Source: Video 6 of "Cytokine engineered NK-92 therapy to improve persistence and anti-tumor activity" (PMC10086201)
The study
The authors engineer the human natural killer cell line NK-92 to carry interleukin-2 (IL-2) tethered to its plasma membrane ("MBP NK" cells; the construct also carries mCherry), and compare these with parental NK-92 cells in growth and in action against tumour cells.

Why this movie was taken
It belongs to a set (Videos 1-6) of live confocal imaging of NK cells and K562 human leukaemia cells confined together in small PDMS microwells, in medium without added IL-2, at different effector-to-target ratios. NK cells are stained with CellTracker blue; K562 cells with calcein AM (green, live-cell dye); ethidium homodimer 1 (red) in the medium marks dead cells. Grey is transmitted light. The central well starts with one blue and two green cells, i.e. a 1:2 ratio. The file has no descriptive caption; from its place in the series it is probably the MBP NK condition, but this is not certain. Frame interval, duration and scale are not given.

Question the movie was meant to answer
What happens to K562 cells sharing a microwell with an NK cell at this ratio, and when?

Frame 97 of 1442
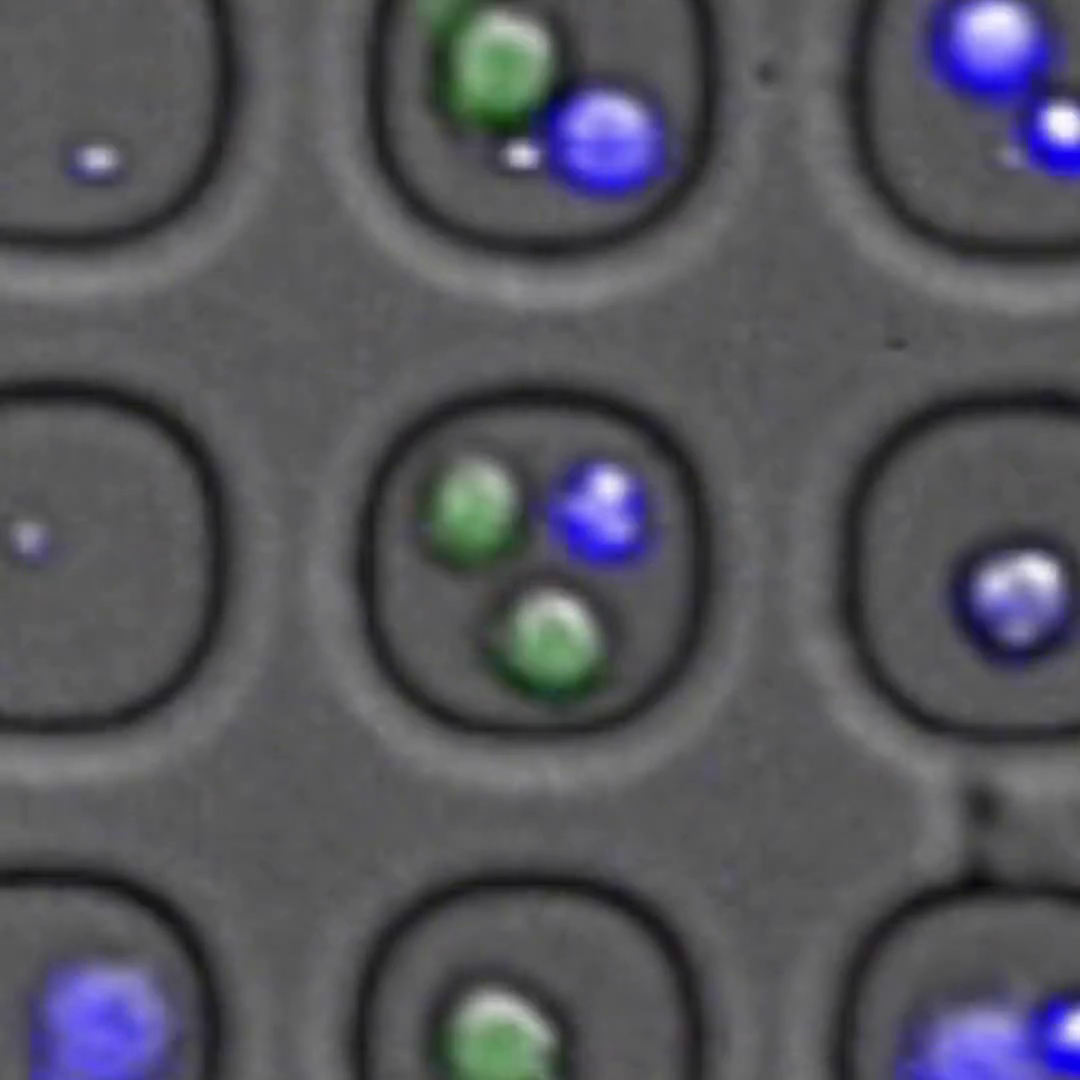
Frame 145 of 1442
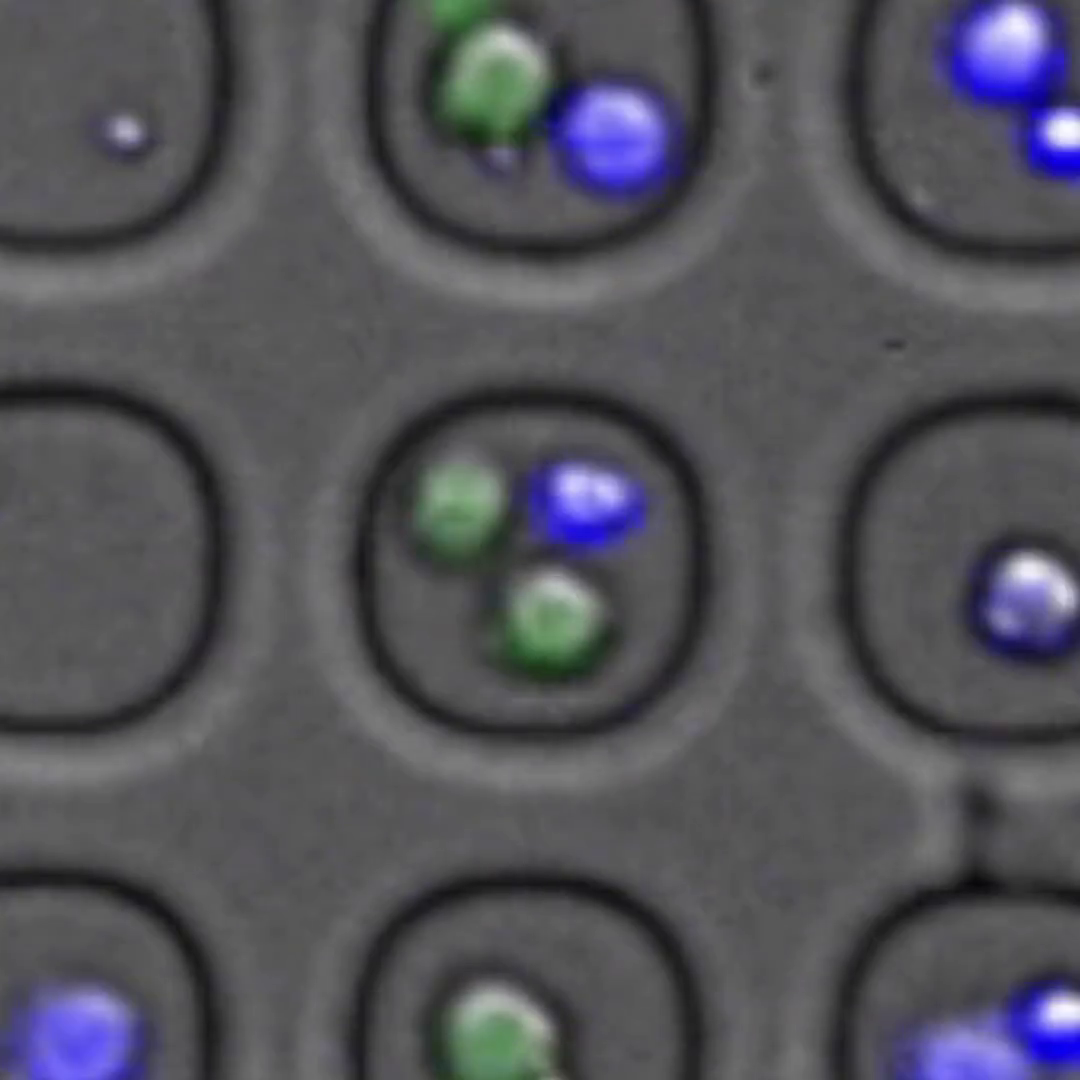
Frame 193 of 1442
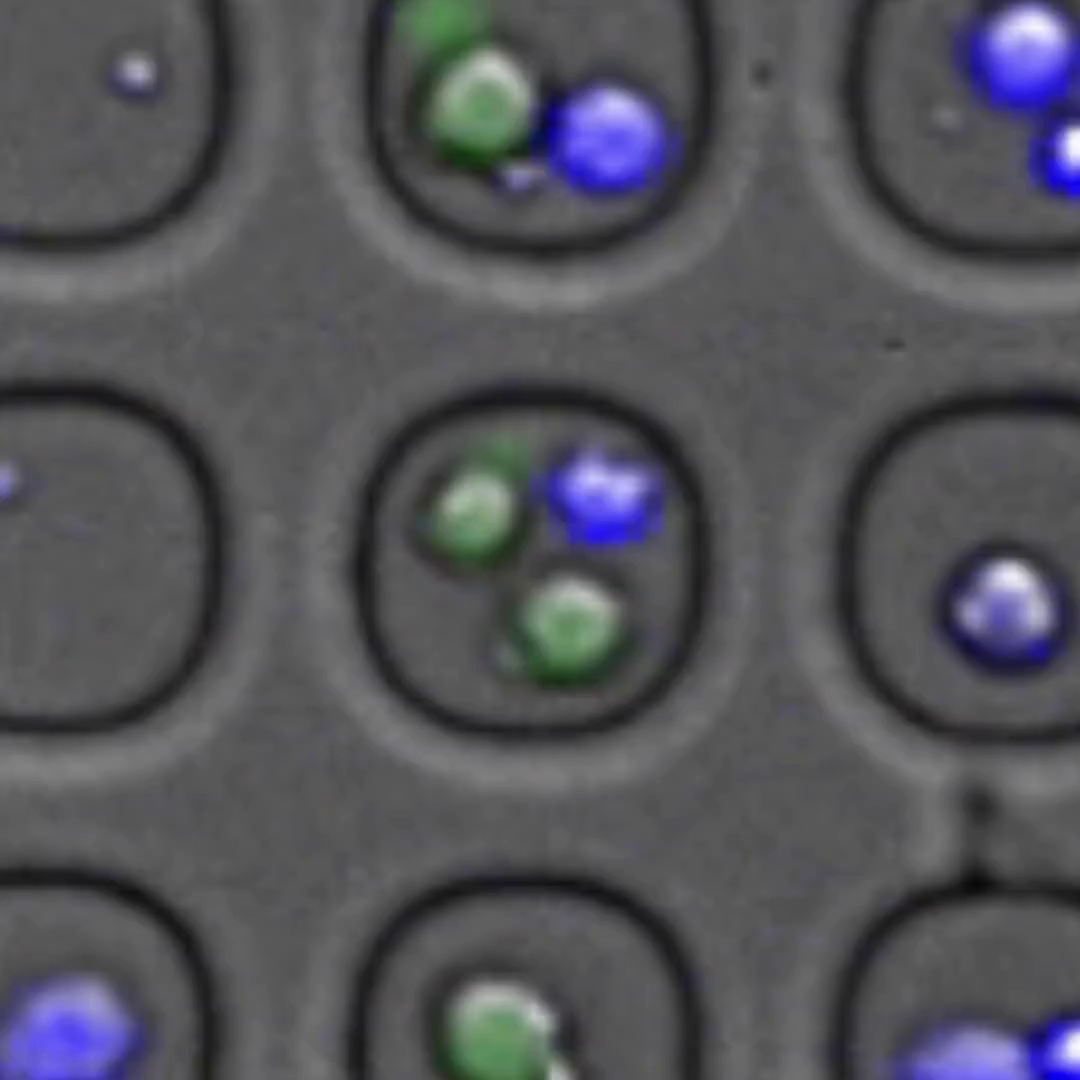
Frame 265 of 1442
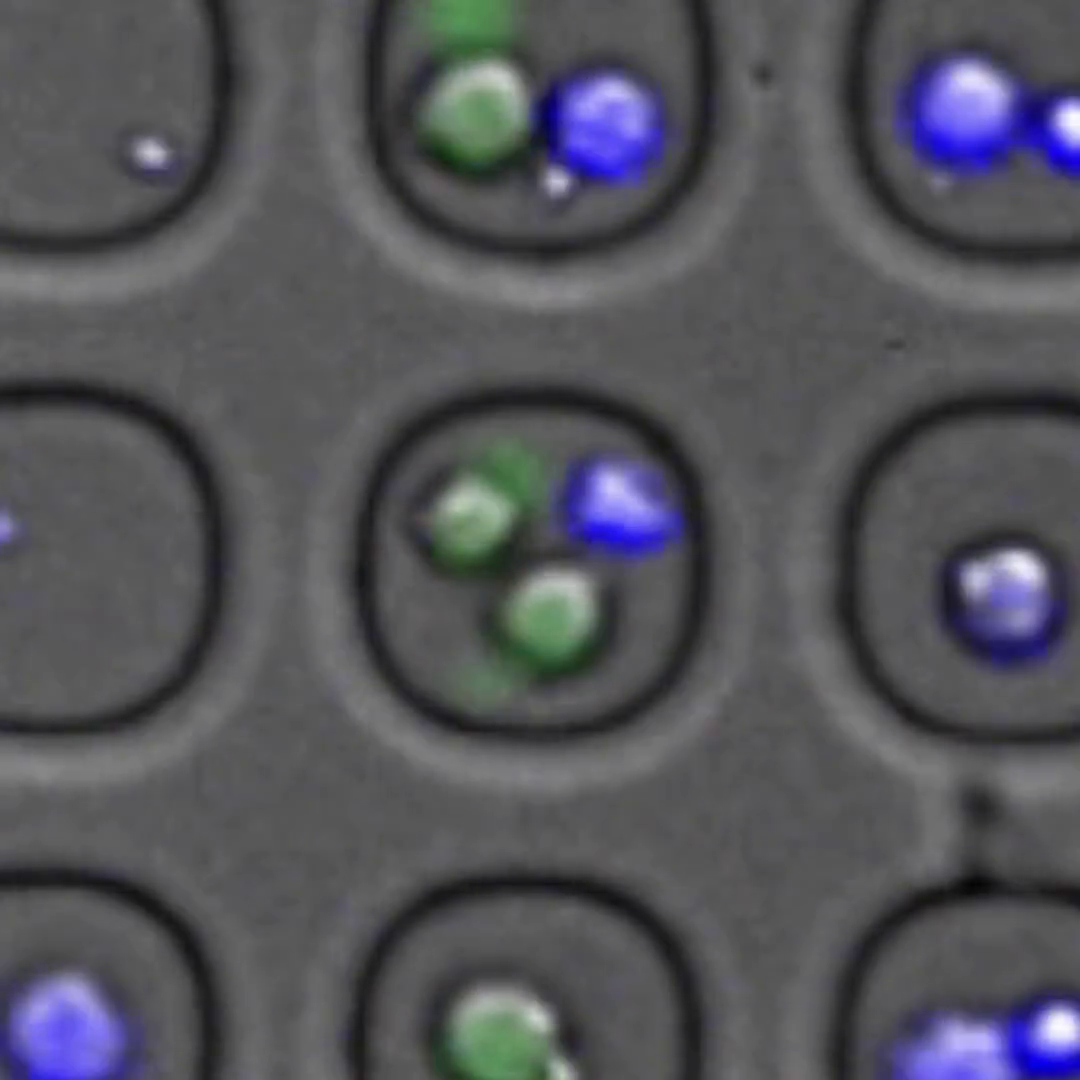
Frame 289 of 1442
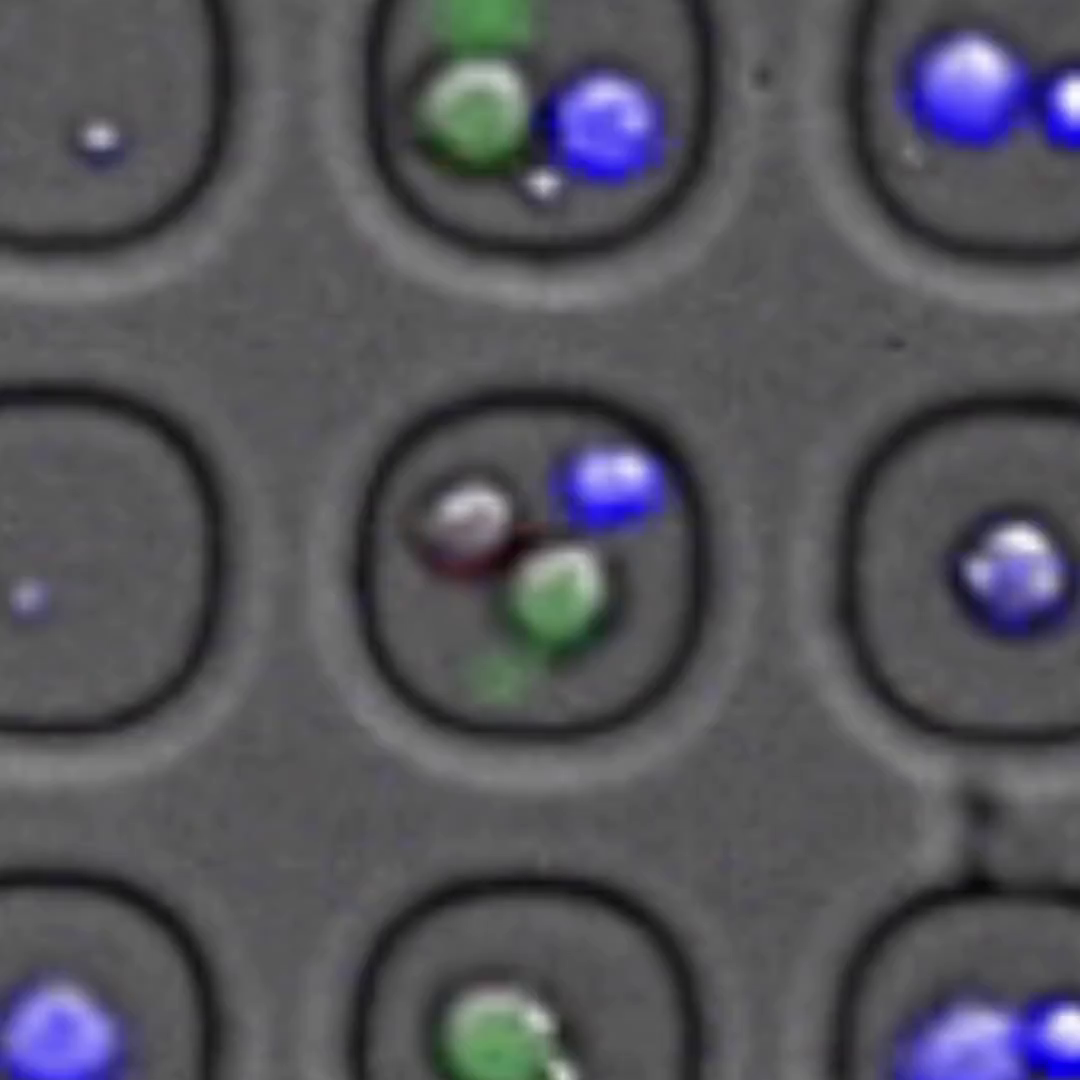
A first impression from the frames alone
A long-lived sealed balloon is the commoner course; the quick rupture is the exception. Seen: the target in the well above carries a soft calcein-filled bulge from about frame 97 until both empty at 505-529, about 17 images. The larger central target carries one from about 241 to 697, about 19 images. Only the smaller central target ruptures within 3-4 images. Each is one broad, soft bulge that does not visibly retract, has almost no transmitted-light outline, and empties in the same step as the body. In the larger central target it also grows and brightens. Known: typical apoptotic blebbing is dynamic, with many small blebs and often fragmentation, whereas gasdermin-type death gives large balloons but often fast leakage. Inference: a persistent sealed balloon fits neither neatly and may reflect cortex detachment with osmotic inflow held in check by membrane repair. Crop and focus limit the view of the upper cell.

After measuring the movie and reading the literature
Some leukaemia cells grow one balloon before bursting
In three movies of leukaemia cells sharing small wells with natural killer cells, 8 of 15 dying cells checked pushed out one smooth dye-filled bulge that lasted anywhere from a few images to about twenty and then emptied together with the cell.

No test of cause or mechanism was possible: the files have no z-stack, membrane dye, gasdermin marker or K562-only control. What follows is shape and timing.

Some K562 cells do grow a long-lived balloon. The larger central target carries one soft lobe from about frame 241 to 697, and the target above from about 97 to 505. With one real image per 24 frames these last about 19 and 18 images. In the large cell the fitted lobe radius rises from 29 to 48 pixels with a body of 41-47, and no dip exceeds 1.6 pixels. Lobe and body then lose calcein between two images, and ethidium follows.

The contrast with a quick rupture fails. The small central cell also grows one lobe, over five images, before it empties. Across Videos 4-6 I checked 15 deaths by eye. Eight had a lobe, lasting about 2 to 20 images; only four kept it for ten or more. Seven had no visible lobe. The long balloon is therefore one course among several, not the commoner one. Many wells are cropped, so even 8 of 15 is rough. The brightening is not specific, since a surviving K562 also brightens.

Several measurements are less tidy. In Video 5 right the body shrinks from 46 to 40.5 pixels as the lobe grows, so contents may shift rather than total volume rise. Video 4 bottom-left fits are unstable, and its body looks faintly green one image after the lobe has gone. Joint emptying is clear in 7 of 8.

Lobes were not seen in Videos 1-3, where two closely followed cells formed many small blebs. Those movies match the parental rows of Fig 5A, but differ in cell appearance and imaging, so the NK type cannot be credited.

The best reading is lytic, oncosis-like death with a membrane lobe continuous with the cytoplasm. Osmotic inflow, cortex loss and repair are untested. Gasdermin E remains possible. Light or culture stress remains open, because two of eight lobed cells had no NK cell in view and only one survivor speaks against it.

I considered whether lobe size sets bursting. Final lobe/body ratios are 0.9-1.3 in seven cells, but three of them stayed at that size for five to eight images first, so this is not supported.

Fig 5A shows the lobe without comment. Swelling and rupture of killer-cell targets is known (PMC11980353). What is left is a modest description of its variable time course in K562.

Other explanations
1. Gasdermin E pyroptosis (about 20%, overlaps with the leading view). For: ballooning; killer-cell granzyme B cleaves GSDME (PMC11980353). Against: calcein kept for up to about 20 images; no marker; GSDME in these K562 unknown.
2. Light, culture or handling stress rather than NK attack (about 25%). For: two lobed cells with no NK in view; cells in neighbouring wells die early. Against: one K562 in Video 5 stays green to frame 1441 in the same field; paper reports 79-94% lysis with MBP and 8-15% with parental cells. One survivor is weak evidence and light dose across sets is unknown.
3. Classical apoptotic blebbing under-sampled (about 10%). Against: the same sampling shows many-bleb cells in Videos 2 and 3. For: fast retraction between images cannot be seen.
4. Separate cell or fragment (under 5%). Against: grows from nothing and empties with the body in 7 of 8.
5. Leaked dye pool (under 5%). Against: bounded, growing, persistent.
6. Focus drift (about 5%). Against: body rim and radius steady in the large central cell. For: Video 4 bottom-left signal is erratic.

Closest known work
Nearest opened: PMC11980353 (passages), pyroptosis review: killer-cell granzymes cleave gasdermins, NK cells cause pyroptosis in GSDME-expressing HeLa, swelling then rupture, ESCRT-III repair. Same: swelling and rupture of a killer-cell target. Left as new: only the image-by-image course of a single lobe in K562, and its spread of lifetimes.
PMC4820656 (passages): NK and single K562 in microwells with calcein; no passage on target shape returned.
PMC13396504, PMC11850619 (abstracts only): perforin pores, repair and blocked perforin.
From memory, unchecked: primary necrosis and mixed death in NK-attacked K562; perforin-triggered repair with blebbing. My searches did not retrieve them, so absence from print is not shown.

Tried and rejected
Size-triggered rupture (three of seven fitted cells stayed at final size for 5-8 images). 'Most dying cells balloon' (8 of 15, hand-picked, cropped). Brightness as a sign of swelling (a survivor brightens too). Every file frame as data (one real image per 24). Two-disc fit for Video 5 centre, first lobe images and Video 4 centre (unreliable). Crediting the engineered cells with a different death type (sets differ in cell look and imaging; few parental deaths). Titles recalled from memory as evidence.

